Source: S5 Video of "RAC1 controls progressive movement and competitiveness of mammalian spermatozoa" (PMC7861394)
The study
The authors use computer-assisted sperm analysis (CASA) to measure how mouse and bull sperm swim. They compare mice with and without the t-haplotype, a variant region of chromosome 17, and test drugs that inhibit the small GTPase RAC1.

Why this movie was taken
It is the wild-type (+/+, C57BL/6J) example in a comparison of three genotypes; the other two are heterozygous and homozygous for the t-haplotype. Sperm from the cauda epididymis were released into a medium that induces capacitation, with no drug listed, and filmed at 37°C in a 100 µm deep slide chamber with a 4x dark-field objective. There is one panel and no fluorescent marker. The software overlays head tracks: blue (looks cyan) for progressive, green for motile but less progressive, red for immotile, yellow for tracks begun after the first 10 frames. Grey-white tracks are not explained. Whole tracks are already drawn in the first frame. Recording: 90 frames at 60 Hz, 1.5 s. No scale bar or clock.

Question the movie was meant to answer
How do sperm from a wild-type male move, and what paths do they follow?

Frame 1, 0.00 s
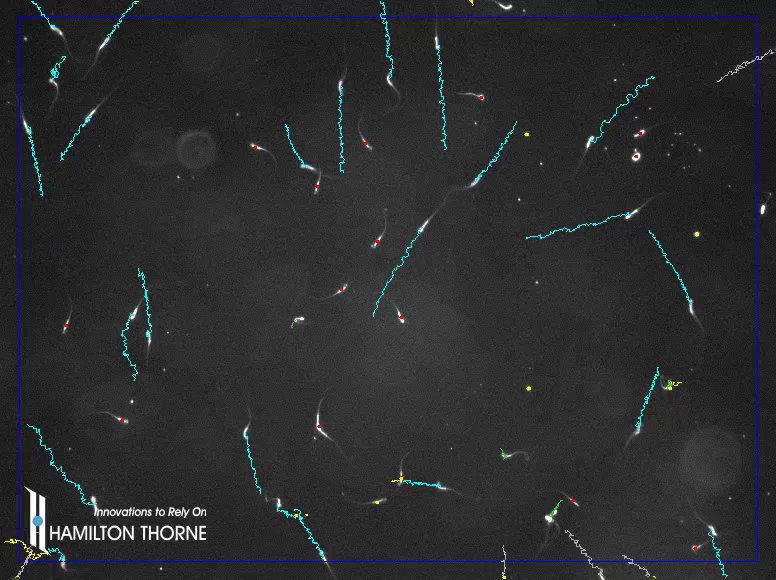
These are mature mouse sperm, each a compact head driven by a long flagellum. Dynein motors in the flagellum slide microtubules against each other, using ATP from glycolysis and from mitochondria in the midpiece. From other work, sperm stored in the cauda are nearly quiescent; bicarbonate and calcium in capacitating medium raise cAMP and PKA activity, which starts vigorous beating, and CatSper calcium entry can later drive hyperactivation. RAC1, a small GTPase, is the suspected motility regulator here, and these wild-type cells set the baseline for sperm carrying the t-haplotype.

The population is already activated but mixed. About two dozen sperm are classed as progressive, about fourteen objects as immotile (one has no visible tail), and four as motile with less progress. One of those four, at the lower right, has two tails trailing from one bright mass, so it is probably two sperm stuck together by their heads. The tracks are drawn in advance, so they show where heads will go over 1.5 s. Most progressive paths are straight or gently bowed, about one to two visible cell lengths long, with a fine zigzag that probably reflects the head swinging with each flagellar beat. Their headings differ widely and immotile cells lie among them, which argues for self-propulsion rather than flow. The immotile sperm could be dead, damaged or not activated; one frame cannot say which.

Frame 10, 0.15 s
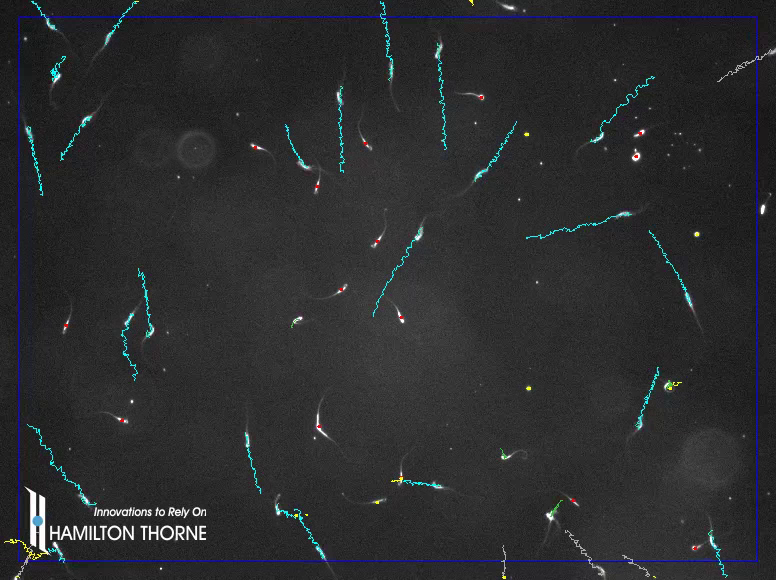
The progressive sperm are turning side-to-side flagellar bending into slow forward travel. At this scale viscosity dominates, so a sperm cannot coast and thrust depends on bending waves running toward the tail tip. Over 0.15 s most sperm advance less than the length of their bright head and midpiece, about a tenth of their drawn path, as expected for fairly steady swimming. Meanwhile the head and midpiece change angle markedly: one sperm above the centre swings from steep to nearly flat by 0.08 s, then back. This supports the earlier reading that the zigzag comes from head yaw, and suggests several beats per second.

Two neighbours at the centre move directly apart, which strengthens the case for self-propulsion over flow. Near the right edge, a less progressive sperm winds its flagellum from an open bend into a tight ring by about 0.10 s without travelling, so its axoneme bends strongly but gives no thrust; part of the ring could come from the cell turning end-on. The immotile sperm keep both head position and flagellar curvature. Their axonemes are therefore probably not cycling; a live sperm merely stuck by its head would be expected to keep beating. Death and lack of activation remain indistinguishable.

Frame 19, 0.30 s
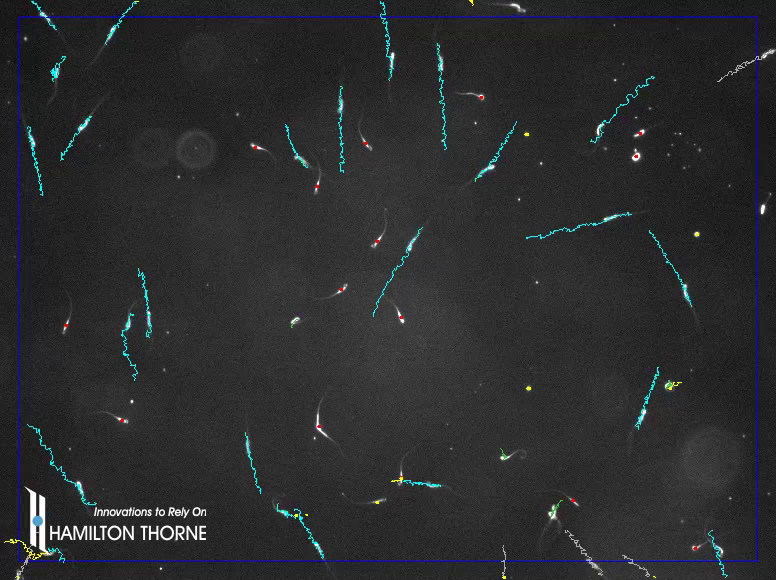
The progressive sperm keep converting flagellar beats into steady travel. The two diverging neighbours at the centre each gain somewhat less than the length of their bright head and midpiece in opposite directions, with no sign of stopping or reversing. Sustained dynein cycling and ATP supply would explain this, though neither is measured here.

Bending differs between cells. Beside the immotile pair at the upper right, one progressive sperm swings its head and midpiece from a shallow slant to steep and hooked by 0.30 s, mostly after 0.20 s, while advancing about as far as its straighter neighbours. Its path has a broader zigzag than theirs, so it probably makes larger, slower proximal bends. These could reflect stronger calcium signalling, but they do not establish hyperactivation.

The less progressive sperm at the lower right hardly changes: its tail stays curled and its head tilts only slightly, so its motor is at most weakly active. The immotile sperm still hold their shape, supporting the inactive-axoneme reading.

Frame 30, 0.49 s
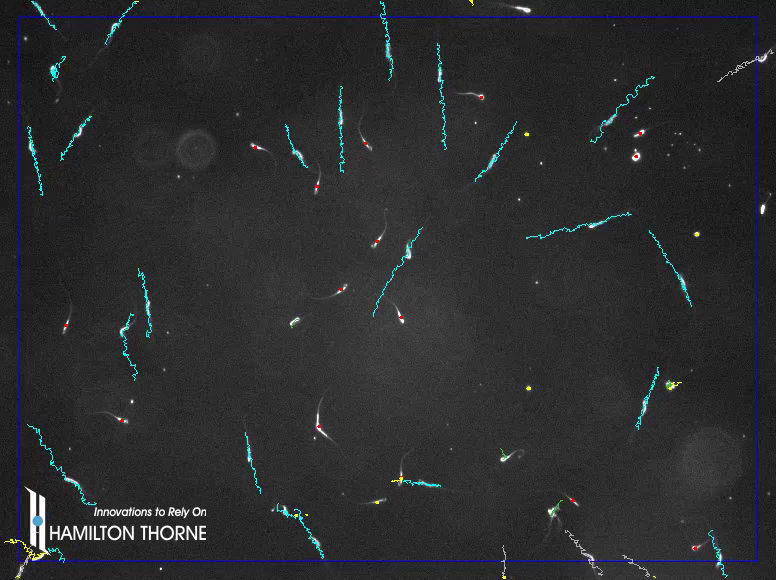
The progressive sperm are holding a near-constant average speed. About a third of the way through the recording, several have covered roughly a third of their drawn paths, and the two diverging neighbours at the centre are still separating. Of that pair, the one nearest the field centre repeatedly swings its head and proximal flagellum between aligned, flatter and steeper postures, yet its course stays nearly straight. Opposite bends may cancel, as dynein activity alternates between the two sides of the axoneme. Alternatively the cell may roll about its long axis with each beat, which lets even an asymmetric beat of mouse sperm average to a straight path (PMC4354980); rolling cannot be resolved here.

The slow bender beside the immotile pair stays steep until about 0.42 s, then swings to shallow by 0.46 s while gaining nearly the length of its bright head and midpiece. This completes its earlier swing, supporting a beat of only a few cycles per second. Its straight average course does not exclude hyperactivation, because rolling hyperactivated sperm can also average straight, but it keeps pace with its neighbours, whereas hyperactivated mouse sperm in that study progressed slowly.

The less progressive sperm at the lower right slowly dips its head and tightens its tail curl, with no travel, while the immotile cells keep their curvature.

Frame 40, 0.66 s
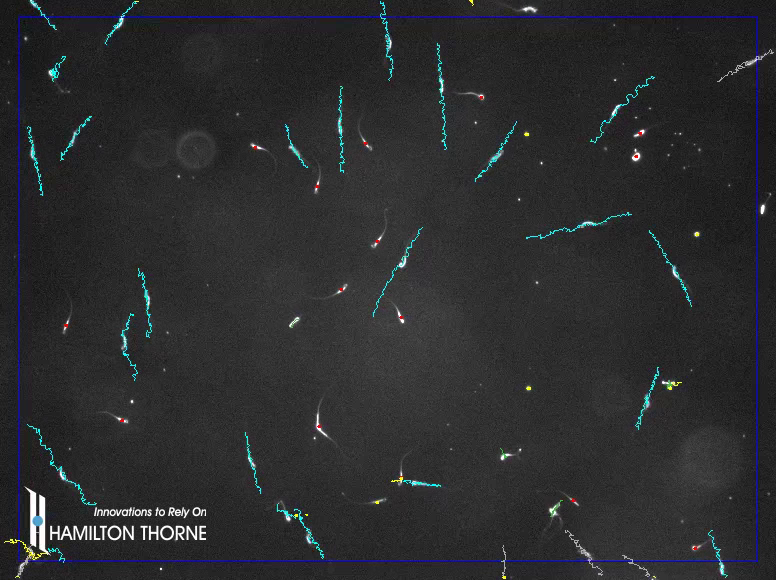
The progressive sperm continue at a steady average pace: at 0.66 s, 44% of the recording, several heads lie about 40% of the way along their drawn paths. The two diverging neighbours at the centre have separated further, one bending its head and midpiece into a hook before recovering its line. Dynein-driven beating is therefore probably sustained, with no visible fatigue or switch in swimming mode.

The slow bender beside the immotile pair moves forward and swings from shallow back to steep, mostly after about 0.61 s. It was last seen reaching steep near 0.30 s, so one full cycle takes roughly 0.35 s, near three per second. That fits the wide, slow beat proposed earlier, although smaller, faster bends could be missed here.

The less progressive sperm at the lower right loses its curled tail profile while its head stays put, so its axoneme is active without producing travel; tethering remains likely. The immotile sperm keep their curvature.

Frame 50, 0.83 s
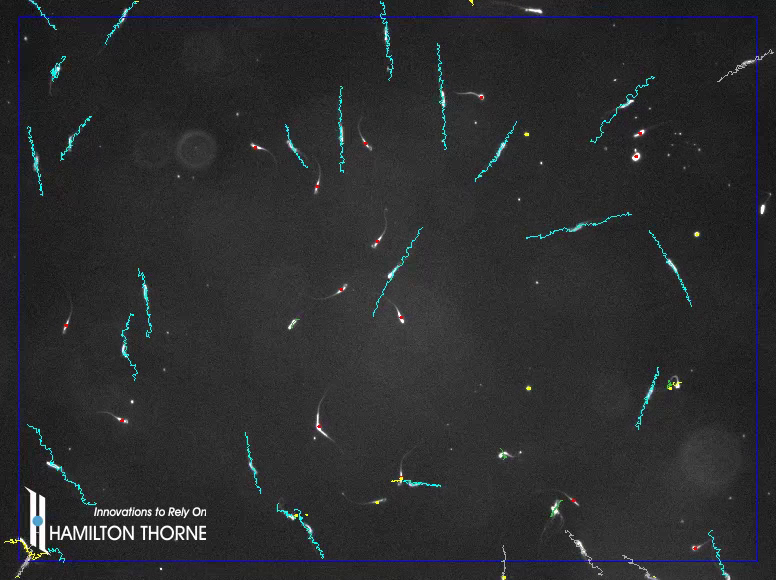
The sperm differ in how they bend their flagella, yet most keep travelling steadily: at 0.83 s, 55% of the recording, several heads lie about halfway along their paths. The central sperm hooks or flattens its head and midpiece more than once between 0.73 and 0.80 s and realigns each time, while still gaining most of the length of its bright head and midpiece. Bends this close together span only a few frames, so no reliable beat rate can be read from them.

The slow bender beside the immotile pair instead makes one swing, from steep to shallow by about 0.75 s, and then holds shallow. It was last shallow near 0.46 s, so this second interval of about 0.3 s supports the estimate of roughly three per second. Slower, wider bending could reflect different calcium, cAMP or ATP states, none measured here; it is still advancing, so hyperactivation remains unproven.

The less progressive sperm at the lower right now hooks its distal tail to the side opposite its earlier curl, again without net travel. Its axoneme therefore bends both ways but takes tenths of a second to do so, far slower than its swimming neighbours. The immotile sperm remain fixed in shape.

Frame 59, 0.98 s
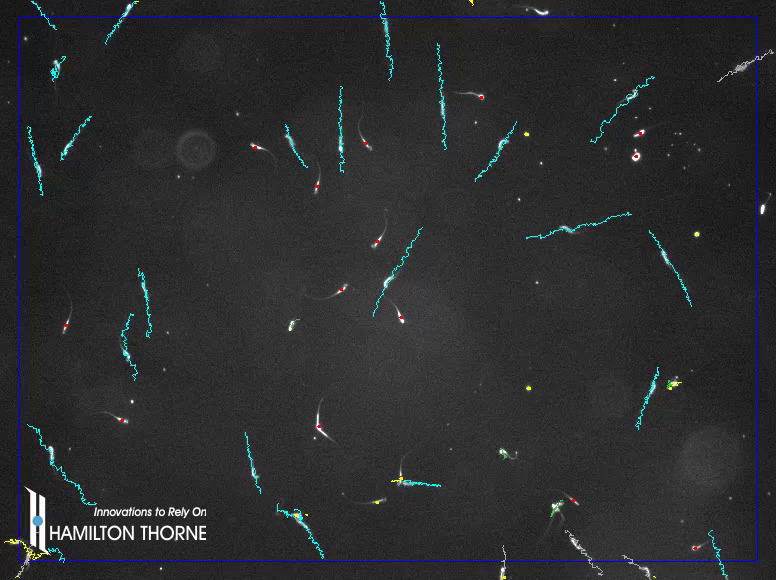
The progressive sperm sustain their flagellar drive: at 0.98 s, 65% of the recording, several heads lie a little over 60% of the way along their paths, so average speed remains nearly constant. Near the bottom, left of centre, two swimmers run into the same spot from opposite directions and overlap from about 0.9 s. Whether they touch or pass at different depths is not yet clear.

The wide bender beside the immotile pair goes from shallow at 0.83 s to steep and hooked by about 0.89–0.93 s, then back to shallow by 0.98 s. This steep bend comes about 0.27 s after the previous one began, near four per second, so the cell holds one posture and then swings quickly rather than beating evenly. It still moves forward between reversing bends, which argues against a sustained one-sided bend but does not rule out hyperactivation.

At the upper centre, another progressive sperm hooks to one side by 0.84 s, to the other by about 0.91 s, and realigns by 0.94 s without leaving its line, as expected if successive bends balance. The less progressive sperm at the lower right keeps its tail hooked while its head and neck swing round, still without net travel; the immotile sperm remain unchanged.

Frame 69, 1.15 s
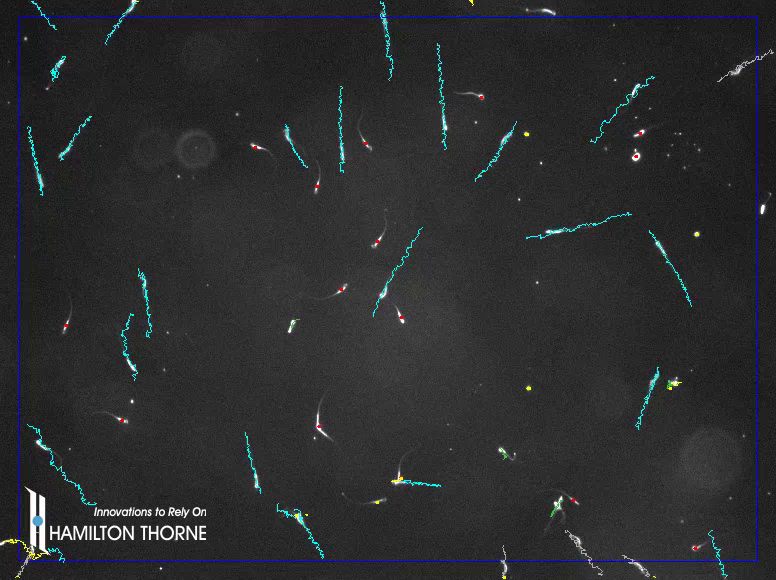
The progressive sperm keep up their drive late in the recording: at 1.15 s, 77% of the way through, several heads lie about three-quarters along their paths, so ATP supply and dynein cycling are probably still sustained. Near the bottom centre one swimmer reaches a stationary sperm from about 1.0 s and pushes past its head end. The stationary sperm shifts along the swimmer's heading by nearly one head length, so the two probably touch, although drag through the fluid could add to it. The two swimmers that met further left stay overlapped and advance little.

Two cells show different rhythms. The upper-centre sperm hooks its head and midpiece at about 1.01 s, straightens, then kinks to the opposite side near 1.11 s. That is half a cycle, suggesting five to six beats per second. The wide bender beside the immotile pair stays shallow until about 1.06 s and is steep by 1.08–1.15 s, roughly 0.2 s after its previous steep bend began, so its rhythm has quickened.

At the upper left, a progressive-class sperm has been bending actively while circling in a small knot. It has moved off the knot, but more slowly than its neighbours; its head may have been lightly attached. The other immotile sperm remain unchanged.

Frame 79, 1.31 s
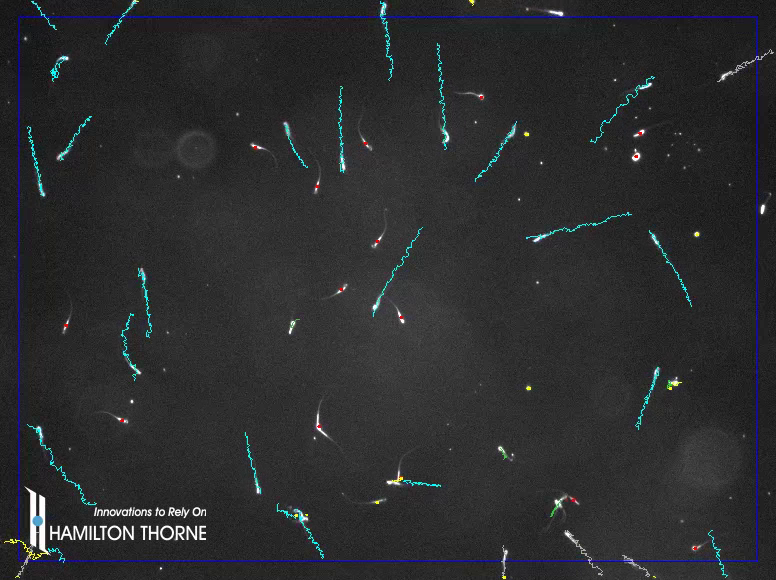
The progressive sperm are still turning flagellar bends into forward travel at 1.31 s, 87% of the recording. The central sperm and the one crossing the right of centre have each gained about the length of their bright head and midpiece and are nearing the ends of their paths, so dynein drive is probably undiminished. Near the bottom centre, the swimmer that pushed past the stationary sperm now lies mostly beyond it, and the stationary cell does not spring back. Further left, the two overlapped swimmers turn apart into a V from about 1.25 s but gain little ground, so their meeting has at least delayed them.

The upper-centre sperm bows its head and midpiece near 1.20 s, realigns, then hooks strongly to the other side by 1.31 s, another half cycle of about 0.1 s and so again five to six beats per second. The wide bender beside the immotile pair flips from steep to shallow between 1.18 and 1.20 s, then stays mostly shallow while advancing. Its beat is therefore uneven, with fast swings and longer holds. Those holds could mean asymmetric dynein control, but do not show hyperactivation.

At the upper left, the sperm that left its knot bends into a hook and advances about half as far as its neighbours. The other immotile sperm keep their head positions and proximal curvature.

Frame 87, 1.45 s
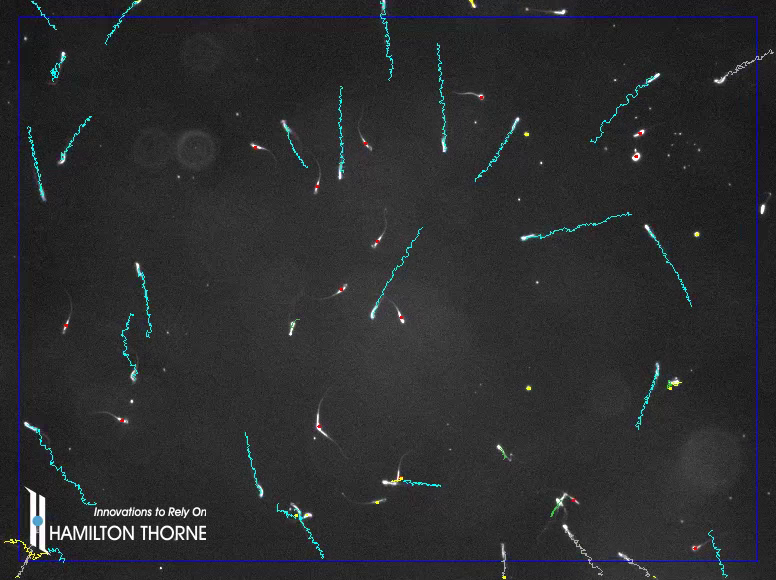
Most progressive sperm keep their flagellar drive to the end: at 1.45 s, 97% of the recording, the central sperm and the one right of centre have reached the ends of their drawn paths. Dynein cycling in these cells therefore probably ran without interruption, although 1.5 s is too short to test ATP supply over time. The two swimmers that met near the bottom are the exception: they bend but still gain little.

The wide bender beside the immotile pair swings from shallow to steep by 1.37 s, hooks until about 1.40 s, then lines up with its path by 1.45 s. Its previous steep bend began near 1.08 s, so this interval of almost 0.3 s brings its average back to about four per second. The upper-centre sperm straightens from its strong hook by 1.33 s, bends to the other side near 1.38 s and ends aligned, having advanced along its line.

The sperm that left its knot at the upper left unhooks with little further travel. The immotile cells never changed shape, apart from the one nudged by a passing swimmer. Wild-type sperm here thus mostly swim nearly straight, zigzagging paths, probably because reversing bends or rolling even out over several beats. RAC1's contribution cannot be judged without the other genotypes.

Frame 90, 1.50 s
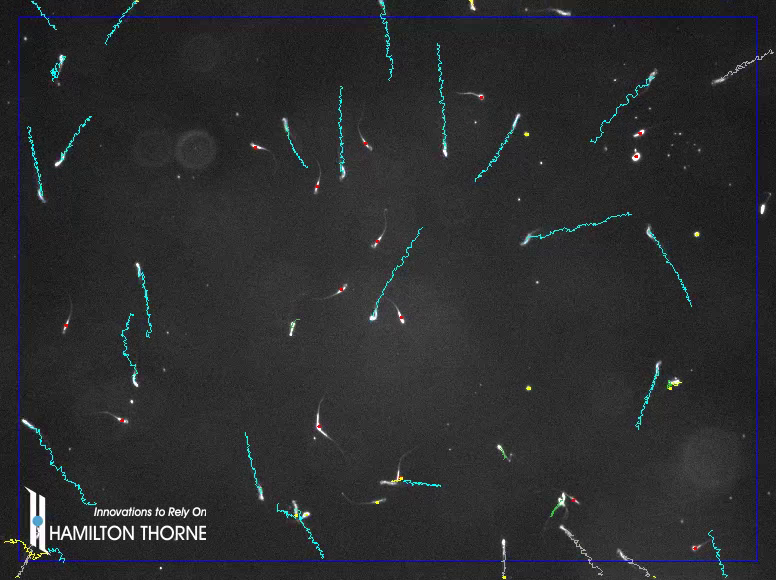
The progressive sperm are still cycling their flagellar motors when the recording ends. These 0.05 s are too short for clear net travel, but long enough to catch single bends. The sperm right of centre stays nearly in line with its path until 1.48 s, then tilts its head and midpiece steeply by 1.50 s. The central sperm hooks its head end in the same final step. Proximal bends can therefore develop within about one frame, 0.02 s, so beat rates read by eye at 60 Hz may be too low.

The upper-centre sperm kinks at 1.47 s and realigns by 1.48 s. Its last strong hook to the same side was near 1.31 s, with an opposite bend between, so one full cycle took about 0.16 s. That supports five to six beats per second for this cell. The wide bender starts to leave its line again, with no lasting turn.

The immotile sperm hold their shape while neighbours beat, so their axonemes were probably inactive throughout, whether dead or simply not activated.

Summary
Each mouse sperm swims by using ATP-powered dynein to send bending waves along its flagellum. At this scale viscosity stops it coasting, so travel needs continuous beating. From other work, bicarbonate, calcium and cAMP/PKA signalling switch on this beating in capacitating medium. Already at 0.00 s the population is mixed: about two dozen progressive sperm, about fourteen objects classed as immotile and four less progressive, one of them probably two sperm joined by their heads.

From 0.00 to 1.50 s most progressive sperm advance at a fairly steady average pace, about halfway along their paths at 0.83 s and near the end by 1.31 s. Their heads swing from side to side, yet the paths stay nearly straight, because successive bends cancel or because the cells roll with each beat (PMC4354980). One straight swimmer alternates sides at about five to six full cycles per second, and one wide bender averages about four, unevenly and without turning away; for others the frame rate is too low. Two swimmers meet near 0.9–1.0 s and gain little afterwards. A few sperm flex almost in place, and the immotile cells keep their shape. Signalling, ATP and RAC1 activity are not measured.

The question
Most wild-type sperm swim progressively along straight or gently bowed, finely zigzagging paths, about one to two and a half visible cell lengths in 1.5 s. The movie answers this clearly for this field over this time. The tracks at 0.00 s give path shape, and heads at 0.49, 0.83, 1.31 and 1.50 s confirm steady travel along them. Varied headings beside motionless cells argue against flow. No progressive sperm circles over a long path, although one at the upper left first winds in a small knot and then moves off slowly.

For wild-type males generally the answer is partial: this is one brief field with software-assigned classes. It cannot establish hyperactivation, RAC1's role or a difference from t-haplotype sperm.

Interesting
1. Encounters between sperm end differently. Near the bottom centre one swimmer passes a stationary sperm from about 1.0 s and goes on; the stationary cell shifts by nearly a head length and does not return, so contact is likely, though fluid drag could contribute. Further left, two swimmers meet near 0.9–1.0 s, overlap, splay into a V and gain little ground to 1.50 s; sticking, collision or a chance overlap in depth are all possible. I am confident of the events, less of the causes. Higher-magnification imaging with depth information would test this.

2. Some sperm seem to be joined by their heads. An immotile object below the centre has two thick arms meeting at a sharp corner, each thinning into its own tail, which fits two cells better than one kinked flagellum. At the lower right, a mass with two flexing tails advances only about half a visible cell length in 1.5 s, slower than nearly all single progressive sperm. Other work describes mouse sperm in head-joined duos and trios, one trio progressing faster than single cells (PMC4354980), so joining need not slow them. My confidence in joining is moderate. Membrane and nuclear dyes at high magnification would show the number of heads.

3. Progressive sperm differ in zigzag width: the wide bender and a lower-left sperm swing roughly one and a half to two times as far sideways as straighter neighbours, and slowly, about three to four times per second, yet travel as far. This could reflect uneven capacitation or calcium signalling. Hyperactivated mouse sperm can beat about this slowly and still average a straight line by rolling, but progressed slowly in that study (PMC4354980), unlike these. The difference is moderately certain, its cause a guess. High-speed flagellar imaging with a calcium dye, with and without CatSper inhibition, would test it.

